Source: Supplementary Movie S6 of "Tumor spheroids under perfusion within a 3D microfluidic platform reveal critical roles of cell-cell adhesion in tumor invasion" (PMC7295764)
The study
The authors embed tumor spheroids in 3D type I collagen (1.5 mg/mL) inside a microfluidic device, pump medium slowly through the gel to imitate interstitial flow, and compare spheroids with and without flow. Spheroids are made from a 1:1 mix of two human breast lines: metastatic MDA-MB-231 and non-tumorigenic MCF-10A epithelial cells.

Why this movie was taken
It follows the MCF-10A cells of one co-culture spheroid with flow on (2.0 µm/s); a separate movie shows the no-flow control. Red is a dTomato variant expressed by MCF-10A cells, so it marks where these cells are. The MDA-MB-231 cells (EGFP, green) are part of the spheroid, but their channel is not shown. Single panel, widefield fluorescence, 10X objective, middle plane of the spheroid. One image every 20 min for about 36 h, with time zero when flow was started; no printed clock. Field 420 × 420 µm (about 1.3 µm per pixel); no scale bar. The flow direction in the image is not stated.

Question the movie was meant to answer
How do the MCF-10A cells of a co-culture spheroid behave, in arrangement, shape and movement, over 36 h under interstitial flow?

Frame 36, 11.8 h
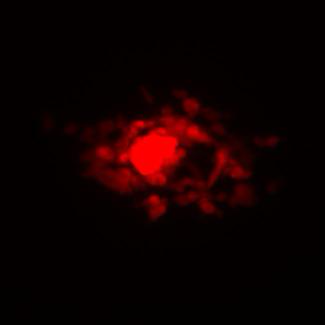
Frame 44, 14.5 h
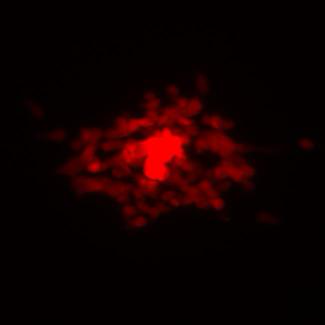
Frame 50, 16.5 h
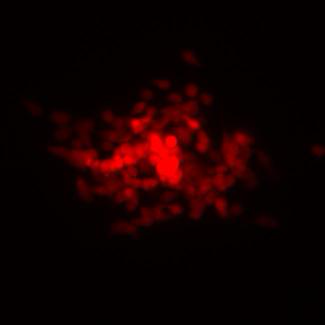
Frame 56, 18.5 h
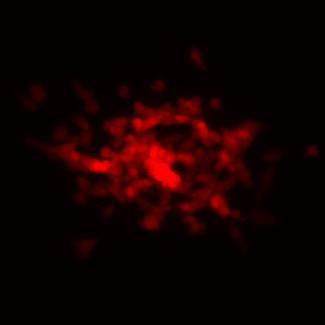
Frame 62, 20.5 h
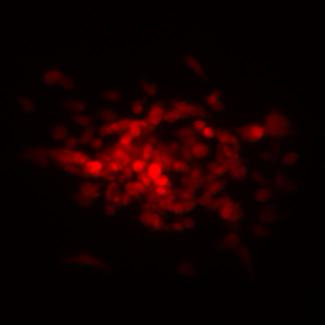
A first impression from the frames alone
The same circular contour is vacated and re-occupied by tangential MCF-10A cells for about 24 h. Seen: a smooth thin arc surrounds the gap at 9.1 h. An arched row lies over the upper border at 18.5 h, a long curved strand at about 22.5-26.6 h, and a near-complete ring at 31.6-32.6 h. By eye on the contact sheets, the 9.1 h arc and the 32.3 h ring share upper, lower and arc-side borders to within roughly 10 µm, although the cells have exchanged places in between. At 31.6 h, short spindles just outside the lower border point outward while ring cells lie along it. The notes treat each arc as a separate transient. Inference: cells and contacts turn over, but a lasting template may remain, such as the wall of the original spheroid cavity, circumferentially packed collagen, or deposited matrix. Cells would align along it inside and switch to radial alignment outside.

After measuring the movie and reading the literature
Cells keep lining one fixed upper border
In one mixed breast-cell clump falling apart under slow flow, MCF-10A cells lie along the same curved upper border, 45-50 µm from a fixed point, in 24 of 25 hourly samples over the last day of the movie while the brightness pattern along it changes within about two hours, but the rest of the supposed circle is lined only now and then and its cause is untested.

Three limits come first. No collagen was imaged, only one flow spheroid is available, and cells on the border were not tracked one by one. The test of the full claim, one circle used again and again, came out against it.

The first reader proposed that MCF-10A cells leave and reoccupy one circular contour for about a day, guided by a lasting template. At 9.1 h a smooth circle is indeed present (radius 44 px), but it is no fixed wall: its right side moves from about 40 px at 7-8 h to about 50 px by 13 h. It is a snapshot of a shell of cells moving outward, and the no-flow spheroid has a similar shell.

A late ring is also real: the circle search, given no hint, returns nearly the same circle at frames 96, 97 and 104. Corrected for drift it sits about 13 µm left of the early one. Only 7 of 59 late frames match the early circle, no more than for roughly concentric circles (p 0.27), and around 26-30 h the early circle often ranks low.

One portion is much steadier. Along the upper border the tangential peak lies 45-50 µm from the fixed centre in 24 of 25 samples between 11.8 and 36 h. Displaced centres rarely match it (p 0.008, about 0.03 after allowing for four sectors); right, left and lower sectors are unremarkable. The brightness pattern along it is lost within two hours, so its occupation changes, though it is seldom empty. It was not lined at this radius at 8-10 h.

What holds it in place is untested. A local matrix interface is my best guess. The starting spheroid edge lies near the border at the top and upper right, but far from it elsewhere, so this is not simply the old cavity wall. A stream of cells gliding on each other would look the same. Flow alignment is less likely, because the equally parallel lower border shows little. The reported radial cells outside were not found.

The source paper plots a related fact without comment: MCF-10A density has a shoulder at about 40-58 µm from 6 to 30 h under flow (Figure 2B). Its supplementary figure images could not be checked. Published work describes circumferential collagen at spheroid boundaries, tangential fibres impeding invasion and elongated perimeter nuclei. What remains is one lined sector outlasting the core in one spheroid: a modest lead that collagen reflection imaging would decide.

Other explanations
(a) Separate transient arcs that happen to lie near each other. For: the 9.1 h arc is an expanding shell, 7 of 59 frames match it (p 0.27), and the right, left and lower sectors are unremarkable. Against: 24 of 25 upper samples. As the account of the full circle it is the most likely reading, about 85%; as the account of the upper border about 25%.
(b) A connected stream or strand of MCF-10A cells gliding along one another, with no matrix template. For: explains steady position, moving pattern and a border rarely empty. Against: nothing decisive; needs single-cell tracks or junction imaging. About 28%.
(c) Alignment with the flow axis. The paper's arrow points left; if the movie is oriented alike, the upper tangent is parallel to flow. Against: the equally parallel lower border shows 0.03 against 0.39. About 7%.
(d) Optical effect, the in-focus equator of a shell with blurred cells above and below. For: red sharpness is 39-62 at r<=22 and 73-76 at r 34-46 in frames 91-98. Against: sharpness rises outward in the other epochs too. Compatible with the main reading and (a), (b).

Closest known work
Nearest: PMC7295764 (opened, source): Figure 2B shows a density shell near 50 µm under flow; it has no orientation, position by sector or turnover. PMC5597211 (passages opened): modelled spheroid growth realigns collagen circumferentially at the boundary, said to agree with experiments; the same candidate template, but no cells lining it after the spheroid has gone. PMC8887745 (passages opened): flow during gelling makes collagen tangential around most of the spheroid, which impedes crossing; fibres are pre-aligned and flow is stopped. PMC13639091 (passages opened): elongated nuclei lie at the perimeter of intact spheroids. PMC4773852 and PMC8505749 (search abstracts only): radial collagen around spheroids; curvature-dependent muscle cell orientation. Left as new: one sector of a border that stays lined with tangential cells for about a day after the core disperses, in one spheroid.

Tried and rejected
Whole-circle template including the 9.1 h arc: not supported, 7 of 59 late frames, p 0.27 against concentric circles, and low rank at most sampled frames 79-89. Original spheroid outline as the circle: rejected by right, left and upper-left radii. Radial switch outside the lower border: not found. Stage drift as cause: about 4 px, excluded. Repeated frames: excluded. MDA-MB-231 cells sharing the contour: weak and intermittent, late green band near r 50 px. Sharpness test for a hollow dome: inconclusive.

